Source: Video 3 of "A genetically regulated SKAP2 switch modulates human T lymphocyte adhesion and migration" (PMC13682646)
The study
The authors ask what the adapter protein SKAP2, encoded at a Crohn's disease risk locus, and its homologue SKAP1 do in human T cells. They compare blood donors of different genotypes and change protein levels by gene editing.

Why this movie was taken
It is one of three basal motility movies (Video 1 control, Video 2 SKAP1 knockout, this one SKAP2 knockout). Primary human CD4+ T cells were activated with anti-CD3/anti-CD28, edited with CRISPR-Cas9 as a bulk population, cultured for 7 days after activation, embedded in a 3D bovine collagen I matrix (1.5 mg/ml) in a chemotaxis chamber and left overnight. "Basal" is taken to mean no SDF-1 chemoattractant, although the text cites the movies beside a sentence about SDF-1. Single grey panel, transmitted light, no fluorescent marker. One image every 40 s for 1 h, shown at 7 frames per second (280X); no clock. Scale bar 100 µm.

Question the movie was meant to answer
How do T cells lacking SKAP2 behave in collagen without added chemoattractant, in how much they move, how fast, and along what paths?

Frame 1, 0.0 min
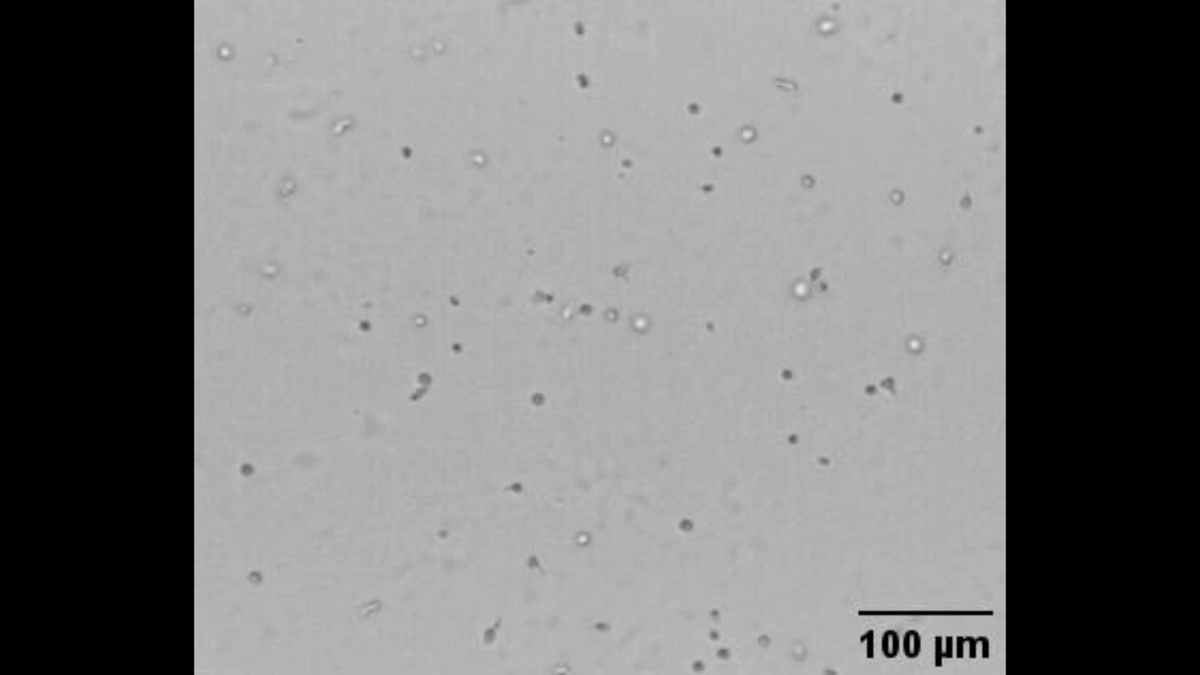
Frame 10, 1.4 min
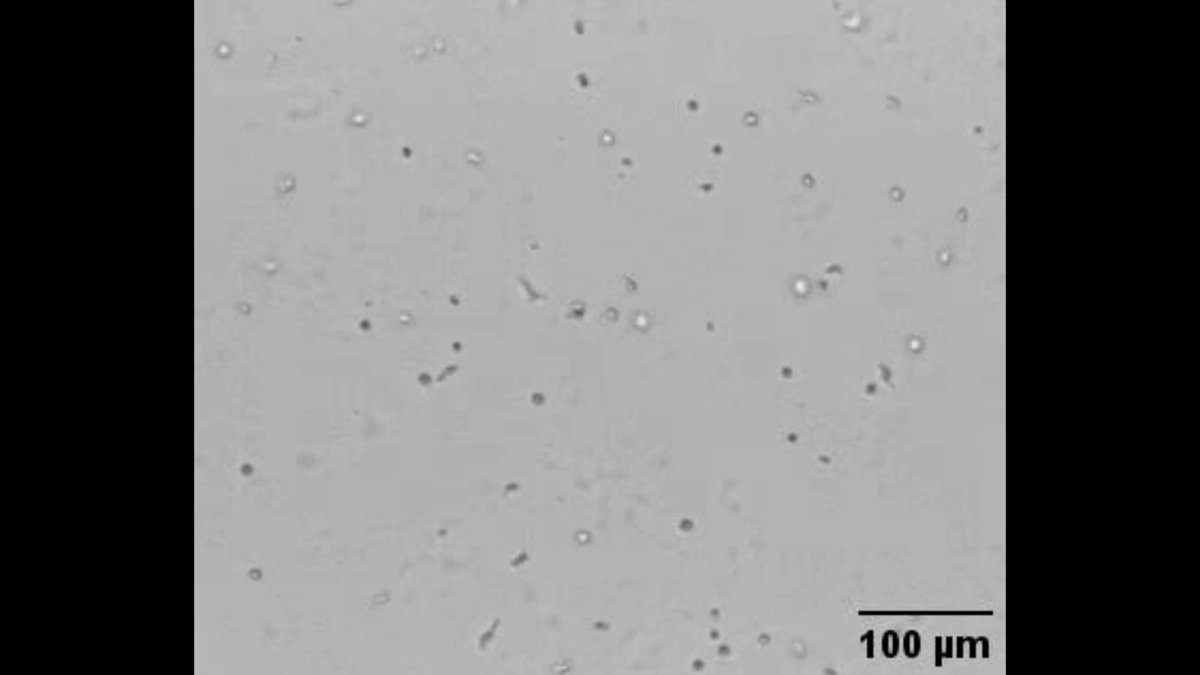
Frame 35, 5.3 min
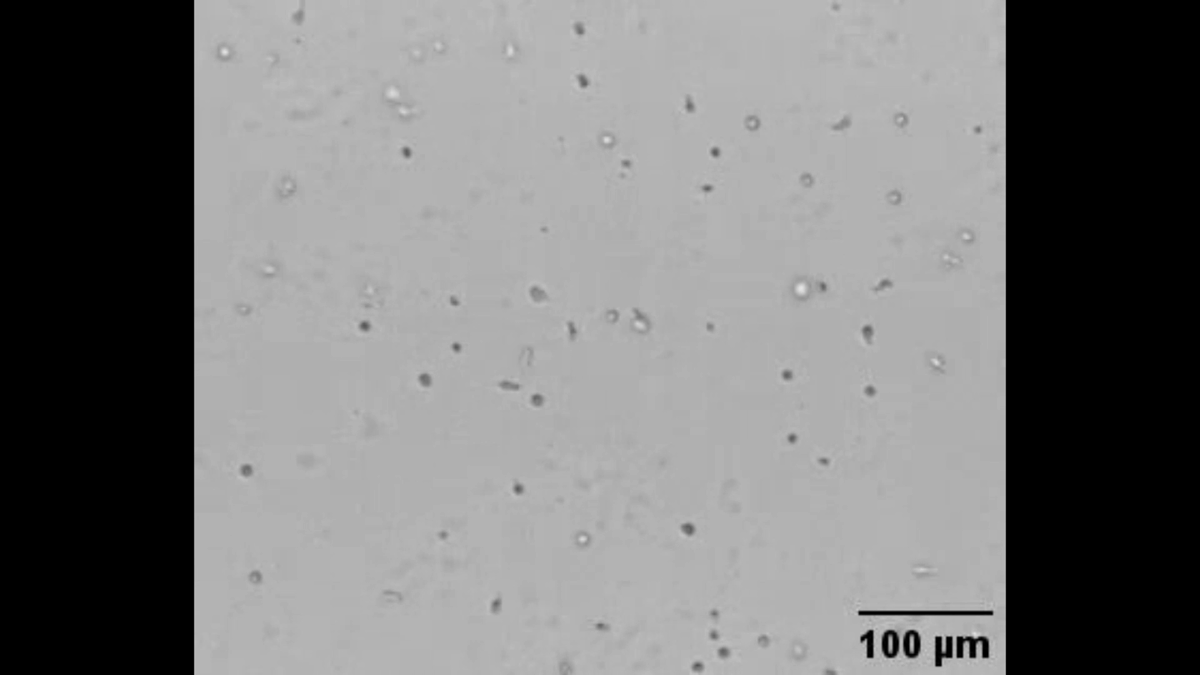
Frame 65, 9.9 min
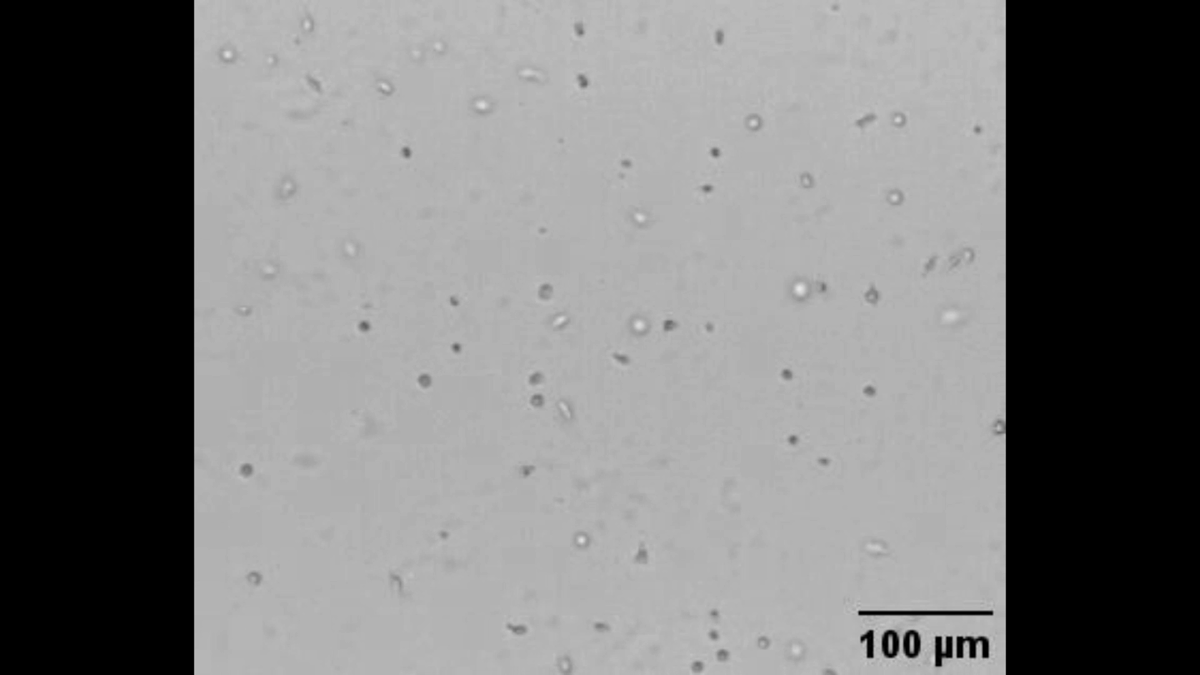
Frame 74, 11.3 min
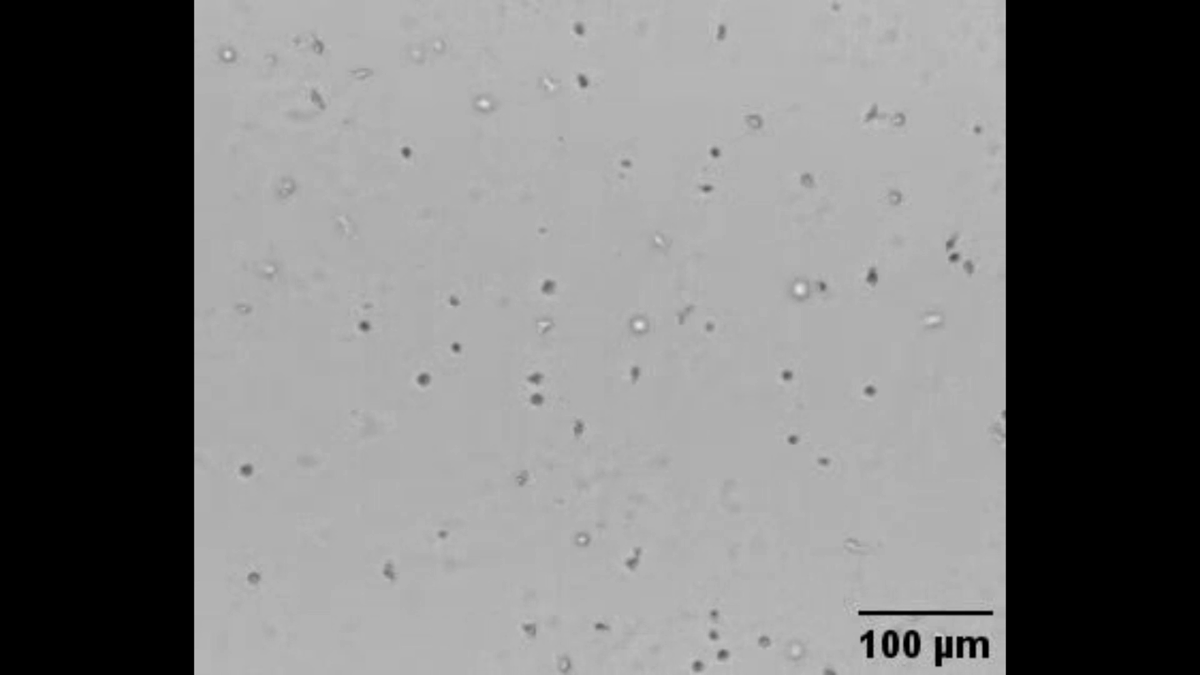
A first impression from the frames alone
The share of cells crawling, rather than crawling speed, is what differs in the SKAP2-edited field. The summary measured about 21% of cell-steps moving here, 11% in the control and 8% in the SKAP1 knockout, with similar mean step speeds in movers (about 12, 10 and 11 µm/min). The frames here show cells repeatedly switching between a round resting state and an elongated crawling state. If the difference is real, SKAP2 would restrain the rest-to-crawl switch, or the exit from crawling, rather than set actin-driven speed, and it would act opposite to SKAP1. That link is inference. One field per condition, viability, focus, donor and editing efficiency could each produce it. In particular, more dead cells in the control would lower its moving fraction.

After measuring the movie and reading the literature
More SKAP2-edited T cells crawl, and somewhat faster
In the one field shown per condition, about twice as large a share of objects is crawling at any moment in the SKAP2-edited gel as in the control, but those crawlers are also roughly a quarter faster, so the change is not in share alone.

The test this claim most needs, replicate fields and donors with a viability dye, cannot be run: there is one movie per condition. What follows describes three fields, not three genotypes.

T cells in collagen alternate between sitting and crawling, so a population can move more because more cells crawl, because each crawls for longer, or because crawling is faster. The first reader proposed that SKAP2-edited cells differ only in share.

The share difference is there. About 28% of object-windows are moving in the SKAP2-KO field, 15% in control and 8% in SKAP1-KO. Tracks longer than 40 µm number 73 of 151, 27 of 142 and 13 of 89; a count needing no linking gives 17 of 66, 9 of 74 and 6 of 58 objects per frame. SKAP2-KO exceeds control at every threshold, cut-off and third of the hour, and the trails show it by eye. It does reverse among the highest-contrast tracks (0.13 against 0.17), while the other three contrast bins agree.

'Not speed' fails against the control, whose crawlers are slower, 8.2 against 10.6 µm/min (P=0.0002 by track), and holds against SKAP1-KO, 10.0 (P=0.38). Share makes up about two-thirds to four-fifths of the gap from control. Control cells also pause longer and stop about twice as often.

The 'opposite to SKAP1' idea does less well. The few SKAP1-KO crawlers have the longest runs (9.1 min) and the highest duty (0.85). If real, SKAP1 loss reduces how many cells are active rather than making crawlers stop. That rests on 13-18 tracks, and this field also has the most near-immobile whole-hour tracks (41, against 24 and 26), so poor viability is an alternative.

Dead cells explain the control less easily: sites occupied all hour are about equal (31, 32, 34 per frame), although its pool of non-static resting objects is larger (29 against 14). Focus and contrast differ between fields and gels were mixed separately.

The paper already reports raised basal and SDF-1-driven mean speed, directionality and maximal speed in SKAP2-KO over several donors. Its mean speed is distance over duration, and its spider plots omit non-moving tracks. I found no moving fraction or run/pause analysis in the text read, but the panels could not be opened. Blots support efficient editing. Earlier mouse work found SKAP1 loss left both speed and migrating share unchanged toward SDF-1.

Conclusion: the hypermotility is seen here and already published. The split, mostly share and partly speed, is a modest one-field refinement; a SKAP2 crawl switch is untested. The paper's own multi-donor tracks could settle it.

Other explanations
1. Field, gel, donor or focus variation. Not excluded.
FOR: one field each; contrast and focus differ plainly; gels mixed separately; the result reverses in 1 of 4 contrast bins.
AGAINST: 3 of 4 bins agree; quadrant shares do not overlap, 0.19-0.29 v 0.08-0.14; direction agrees with the paper's donors. About 25% as main cause.

2. More dead cells in the control. Needs a viability dye, so cannot be run.
FOR: the control has the larger non-static resting pool, 29 v 14 per frame, and some of these may be dead cells jittering.
AGAINST: full-hour static sites are equal, 31, 32, 34 per frame, and the absolute number moving is also lower. Near-immobile whole-hour tracks are 24, 26 and 41, so the rival is stronger for SKAP1-KO. About 12% for control, 30% for SKAP1-KO.

3. Tracking bias.
FOR: tracks are fragments (median 17-29 images).
AGAINST: the link-free count agrees, as does swept area. About 8% for share; about 25% for the control's lower speed.

4. Pure speed effect: share differs about 2-fold, speed about 1.3-fold. Under 5%.

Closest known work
Nearest: PMC13682646 (source, opened). Same: SKAP2-KO human CD4 T cells in collagen are more motile. It reports mean and maximal speed; left as new is only the one-field split into share, speed, runs and pauses.

PMC2845813 (opened): mouse SKAP1-/- and wild-type activated T cells toward SDF-1, some 40% migrating and 13-15 µm/min in both. Same: SKAP1 loss does not slow moving cells. Differs: no loss of migrating share; mouse, chemokine, no SKAP2.

PMC10264576 (opened): SKAP1 review; SKAP1-RapL as part of the T cell stop-signal and of longer dwell with dendritic cells. Stopping as an adaptor function is thus known for SKAP1 with antigen contact; here there is none, and the protein is SKAP2.

PMC10603853 (opened): SKAP2 review; mostly says SKAP2 promotes motility, and reports no overt T cell defect in knockout mice. No run/pause analysis in the passages read.

Reinhold 2009 (dendritic cells) and Boras 2017 (neutrophils): known only as cited in the source. PMC4328143: search result only.

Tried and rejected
Repeated frames: removed. Drift: corrected. Detection threshold, speed cut-off and time trend: SKAP2-KO above control in all; control v SKAP1-KO is weaker (P=0.02, link-free 0.126 v 0.100; changed order of the two only in the non-pooled contrast bin 20-28, 0.161 v 0.166). Linking errors: link-free count agrees. Loss of fast cells: 99th percentile of steps >4 µm/min is 24-26 against a 31 µm/min limit, alike in all. Contrast: agrees in 3 of 4 bins, reverses in the brightest; a first attempt used the wrong column and returned nothing. Elongation as a state marker: major/minor axis ratio in moving v resting is 1.34 v 1.15 (SKAP2-KO), 1.38 v 1.31 (control), 1.36 v 1.24 (SKAP1-KO); the round/elongated switch is clear only in SKAP2-KO, so motion defined the states. One start/stop process for all cells: rejected by inference, since at 0.21 starts/min almost none would stay still for an hour, yet about 30 sites do (some are debris).

